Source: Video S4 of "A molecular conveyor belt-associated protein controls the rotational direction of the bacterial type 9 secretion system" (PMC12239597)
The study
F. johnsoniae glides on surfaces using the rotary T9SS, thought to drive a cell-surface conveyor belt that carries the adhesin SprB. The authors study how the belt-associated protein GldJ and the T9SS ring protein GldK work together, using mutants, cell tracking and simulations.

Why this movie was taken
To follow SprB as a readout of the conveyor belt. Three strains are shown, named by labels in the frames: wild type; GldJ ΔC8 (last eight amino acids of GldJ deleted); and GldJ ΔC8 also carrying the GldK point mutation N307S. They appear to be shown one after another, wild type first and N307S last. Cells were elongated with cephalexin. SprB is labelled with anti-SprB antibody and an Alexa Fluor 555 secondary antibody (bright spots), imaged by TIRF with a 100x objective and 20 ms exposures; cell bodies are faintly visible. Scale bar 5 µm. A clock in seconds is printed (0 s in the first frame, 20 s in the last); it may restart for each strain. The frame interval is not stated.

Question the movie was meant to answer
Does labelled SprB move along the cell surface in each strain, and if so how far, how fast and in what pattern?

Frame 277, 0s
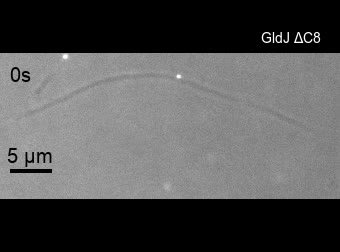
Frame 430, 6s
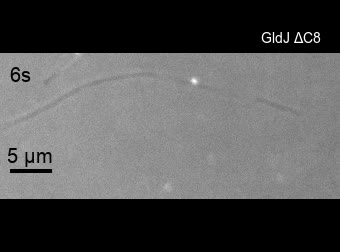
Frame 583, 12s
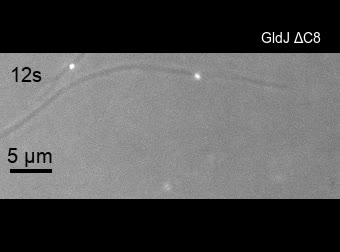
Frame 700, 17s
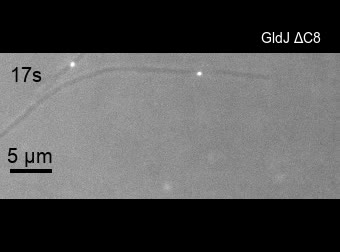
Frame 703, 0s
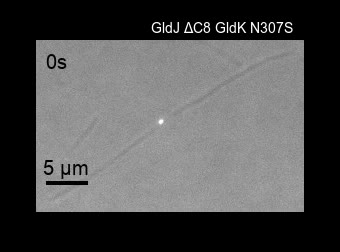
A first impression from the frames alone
The missing winding in GldJ ΔC8 may arise because its SprB cluster hardly moved over the glass, rather than from a straighter track. The frames show the ΔC8 cluster moving about 8 µm along its cell but only about 1-2 µm net over the glass, with one flank change. The wild-type and double-mutant clusters that swung repeatedly also advanced many µm over the glass. In the screw-like picture of gliding, a cell rolls as it slides past adhered SprB. An adhered cluster then stays at one place and one flank in the lab view even if its track on the cell is a normal helix. Inference: this cluster may be on a normal helical track while the cell screws past it. If so, the apparent rescue of winding by N307S is confounded by whether the labelled cluster was gripping the glass. I find this a stronger caution than the small sample alone.

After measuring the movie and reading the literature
Mutant cell slid past a nearly still adhesin
In the one mutant cell filmed, whose adhesin track looks short and unwound, the labelled adhesin was nearly still on the glass for long stretches while the cell slid about 7 µm past it, so a track drawn in glass coordinates cannot show whether the adhesin's path on the cell is normal.

What cannot be tested comes first. Nothing in these files shows whether the cell rolled, whether the cluster was truly stuck to the glass, or what shape the track has on the cell. There is one cluster per strain.

Flavobacterium johnsoniae glides by carrying the sticky filament SprB along a helical track. The paper reads the short ΔC8 track as an immobilised or broken belt. The first reader suspected that the ΔC8 cluster was simply held by the glass.

The observation holds in this 1 cell. The ΔC8 cluster ended 2.5 µm from its start after 17 s, against 19.9 µm in wild type and 10.5 µm in the N307S strain. Meanwhile its distance to the cell's trailing tip shrank by about 7.2 µm, at 0.45 µm/s. In two stretches, 11 of 17 s, the cluster moved under 0.4 µm net while sliding continued. A fixed speck did not drift. The cluster did shift 1.4 µm in the first two seconds, so it was not held all the time.

ΔC8 shows 1 flank change, at every threshold tried. In wild-type and N307S stretches of the same 2.5 µm glass travel, one change is also the commonest count: 58 of 85 and 62 of 134 overlapping windows. So little winding is ordinary for so little travel. Against this, counted by path length the ΔC8 rate is half the others, and the wild-type and N307S counts fall with stricter thresholds.

The single ΔC8 change came mostly from the body swinging 1.46 µm over a cluster that moved 0.39 µm. In the other strains the cluster moved more than the cell axis in 11 of 13 changes; two wild-type changes did not fit. The axis is faintest exactly at the ΔC8 change, and a one-sided fit shows three crossings there, so this point is weak.

The caution is thus supported for this clip. The stronger claim, a normal helix hidden by screw rotation, is not: a straight track on a non-rolling cell would look the same, and a body sweep is not a helix crossing.

The paper does not discuss this. By eye, Fig. 3A-C match the glass-frame tracks, and Fig. 3B puts the ΔC8 curve on one still outline. The frame used for Fig. 3D is not stated. Fig. 2 still shows that ΔC8 cells move poorly.

The principle is known: attached SprB stays still while the cell advances and rotates, and lagging-pole SprB is slow. What is new is only the ΔC8 example. SprB tracking under agarose, or with a body roll marker, would settle it.

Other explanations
1. The reader's full version, a normal helix hidden by screw rotation (about 40%; a special case of the best explanation). For: about 9 s and about 4 µm of sliding on one flank is what rolling with a held cluster would give; published 4.55 µm SprB travel per turn predicts about one flank change for 2.5 µm. Against: no roll visible; flank was not a fixed function of lab position (upper at x=194 px, lower later at 190 px); the one change was mainly a body sweep.
2. A straighter or damaged track without roll (about 30%; compatible with the clip being uninformative). For: about 4 µm along the cell without a crossing. Against: nothing decisive; a roll marker is needed.
3. A stuck cluster, with other adhesins or flow moving the cell (about 25%). For: the body swings and leaves focus at 8-11 s. Against: steady sliding along the cell axis at 0.45 µm/s before and after.
4. Drift, splice or focus loss faking tip retreat (under 5%). Against: fixed speck immobile; dark tip seen early and late; the slope is unchanged without the out-of-focus frames.

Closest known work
Nearest, opened: PMC9870892. Same organism, label and TIRF. A body marker shows wild-type roll (6.1 µm pitch); SprB travels 4.55 µm on the substratum per turn; lagging-pole SprB is slow and thought dragged; firmly attached SprB stays still while the cell rotates and advances. Left as new: only that the ΔC8 example cluster behaves like this class, so Fig. 3B's short track is compatible with continuing motion along the cell.
PMC8986121 (opened): helicoidal SprB; cells sandwiched under agarose to limit cell movement, which would reduce this confound; no GldJ mutant.
PMC13104615 (opened): review restating screw-like gliding and ΔC8; passages read do not discuss reference frame.
PMC5018149 and PMC3704026 (screw-like movement; helical flow): tried, not in the open collection, so not checked.

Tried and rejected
Drift and splices (rejected). Kymographs of the body: too noisy. Automatic tips for WT and N307S: unreliable; WT tip read by eye (about 93 to 112 to 90 px). Body bend as a roll marker: rejected, a flexible cell can slide through its own bend. Second WT cluster as a held control: rejected, it broadly followed the tip. My earlier "cluster moves more than axis in all WT and N307S changes": narrowed to 11 of 13 with automatic intervals. Equal rate of flank changes per glass distance as proof: rejected; it depends on threshold and halves for ΔC8 by path length.

